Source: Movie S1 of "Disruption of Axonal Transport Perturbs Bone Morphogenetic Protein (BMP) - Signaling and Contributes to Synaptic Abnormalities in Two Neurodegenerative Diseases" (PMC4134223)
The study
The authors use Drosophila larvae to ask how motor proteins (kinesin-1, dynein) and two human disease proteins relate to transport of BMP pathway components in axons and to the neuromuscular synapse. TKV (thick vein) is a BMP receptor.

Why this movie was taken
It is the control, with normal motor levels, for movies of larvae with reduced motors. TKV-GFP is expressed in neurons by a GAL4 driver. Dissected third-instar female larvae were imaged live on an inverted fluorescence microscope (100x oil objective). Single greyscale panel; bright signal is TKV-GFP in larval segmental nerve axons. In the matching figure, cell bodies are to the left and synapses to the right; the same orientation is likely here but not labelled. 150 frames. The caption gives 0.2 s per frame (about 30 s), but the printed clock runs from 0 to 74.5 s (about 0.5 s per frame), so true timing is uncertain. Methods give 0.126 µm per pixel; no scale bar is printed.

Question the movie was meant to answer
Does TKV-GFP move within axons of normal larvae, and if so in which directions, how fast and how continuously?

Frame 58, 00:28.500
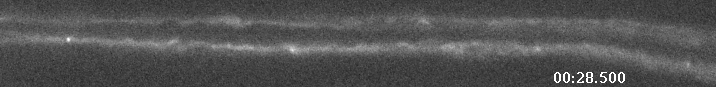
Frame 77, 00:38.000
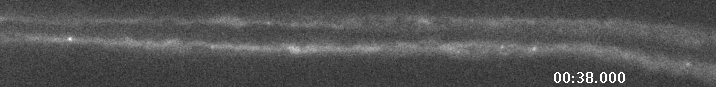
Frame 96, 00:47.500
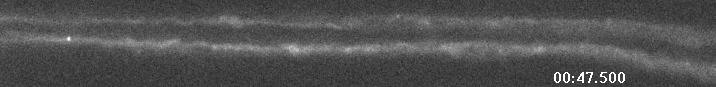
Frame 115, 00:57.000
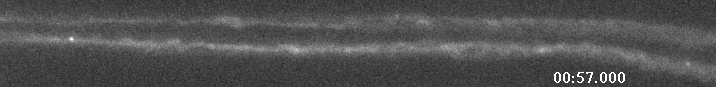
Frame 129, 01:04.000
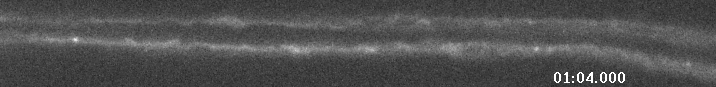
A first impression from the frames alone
An inward carrier meets an outward one head-on; a brighter joint spot moves outward, then splits. Seen: a carrier leaving the mid-strand patch outward pauses at about 41-43 s where an inward-moving carrier reaches it. The combined spot is brighter than either alone and continues outward to about 47 s. By about 48 s it divides: the brighter part stays and the dimmer part runs about 3.5 µm further outward by 53 s. Inference: because two parts reappear after the joint outward movement, the inward carrier was probably reversed and carried outward rather than simply passing. Possible causes are transient tethering (hitchhiking), contact-induced switching of motors, or a shared organelle or obstacle. The background does not predict that opposing receptor carriers influence each other. The alternative is coincidence in neighbouring axons of the same strand, or fission of one endosome. This is a single event.

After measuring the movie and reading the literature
Opposing receptor carriers probably cross rather than reverse
In one meeting in one control movie, an inward and an outward receptor carrier overlap and probably pass each other; whether the outward spot that later splits was two carriers or one is not settled.

This is one meeting in one control movie. The test that would settle it, labelling a single axon, cannot be run here, so the cause stays untested.

Receptor carriers move both ways along a nerve strand that may hold several unresolved axons. The first reader saw an inward and an outward carrier meet, travel outward as one brighter spot, and divide, and inferred that the inward carrier had been turned around.

The meeting and the division are seen. The lines converge at frames 83-87; the overlap is brighter than either carrier (1586 against about 720-1190 and 310-470); from frame 96 a fainter spot runs ahead of one that stays. Drift is negligible and no frames repeat.

The turn-around is not supported. A faint spot emerges on the cell-body side at frames 88-92 at about the original inward speed. Models in which the inward carrier passes and remains visible to frame 92 fit better than being carried outward (by 98 or 93 chi-square units with two backgrounds) or vanishing (by 66 or 53), and simulations of those rivals never favoured passing. The extra brightness also falls by about one inward carrier before the split.

Several results limit this. The end frame was chosen after seeing the data. If passing at constant brightness is required to frame 96, it loses to vanishing by 14 with the plain background. The path test weakens from 0 to 23 of 1066 control paths with that background. The continuing spot is about half as bright, and the outward one 27% brighter. I therefore put passing at about 0.7.

What divides later is inference. A second, fainter outward source is hinted at before the meeting in the rows later used by the fast part, which suggests two outward carriers. But in several windows one blurred spot fits better, the parts cannot be resolved at frames 90-95, and the speeds do not match well. Fission of one carrier remains possible.

The source paper already plots the meeting. Figure 7A's lower kymograph has drawn outward and inward lines that cross here. The fast outward branch is not marked. Figure 8A and Figure S3 mark no encounter, and the passages I read discuss none.

Other movies do not decide it: in kymographs judged by eye, none of four gave an established head-on reversal, but meetings could not be counted. Crossovers are a recognised feature of axonal kymographs. The event is best treated as a probable ordinary crossing of low interest.

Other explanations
1. Inward carrier reversed and carried outward (first reader), about 0.08. For: two parts appear after a joint outward run; fast-part volume (341-707) overlaps the inward one (312-468); outward amplitude is up 27%. Against: worst of the five models with either background; joint brightness falls before the split.
2. Inward carrier fades or defocuses at the meeting, about 0.12. For: single-amplitude fit equal to passing (1147.8 against 1148.5); with the plain background it beats constant-brightness passing by 14. Against: signal at f88-92.
3. Partial transfer: part of the inward carrier joins the outward one and a remnant continues, about 0.07. For: continuation about half as bright, outward spot 27% brighter. Against: one spot's volume varies about 1.7-fold without a meeting (slow part 655-1184), so such changes prove nothing.
4. The faint trailing spot is an unrelated carrier or a fragment of the outward one, about 0.03. Not tested.
5. Drift, repeated frames or splice: rejected.

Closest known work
Nearest: PMC4134223 (source; passages, Figs 7, 8, S3 opened): the same event, drawn as crossing tracks. Left as new: only the unmarked split after f96, unexplained and n = 1.
PMC5167257 (AMTraK; passages opened): in vivo axonal vesicle kymographs have multiple crossovers; offers merge/split detection. Different cargo and animal.
PMC6823667 (crowding review; passages opened): cargoes switch track or reverse around obstacles. General, not TKV encounters.
PMC4039462 (searched inside for crossing, merging, colliding; nothing relevant returned).
PMC10662051 and PMC6890474 (abstract openings only): reversals from opposing motors; RNA granules hitchhiking on lysosomes.

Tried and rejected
Tracing the inward carrier beyond f92: the best path resembles the authors' orange line but ranks 0.98 against a null that includes real tracks; uninformative. First continuation test from f87: possible contamination by the joint spot, redone from f88 and with a second background, which weakened it. Speed continuity of the upper rows: failed to extrapolate (341.6 against 347.1). Intensity bookkeeping as a decisive test: rejected because of 1.7-fold variation in one spot. Counting head-on meetings elsewhere: tracks too faint or ambiguous.

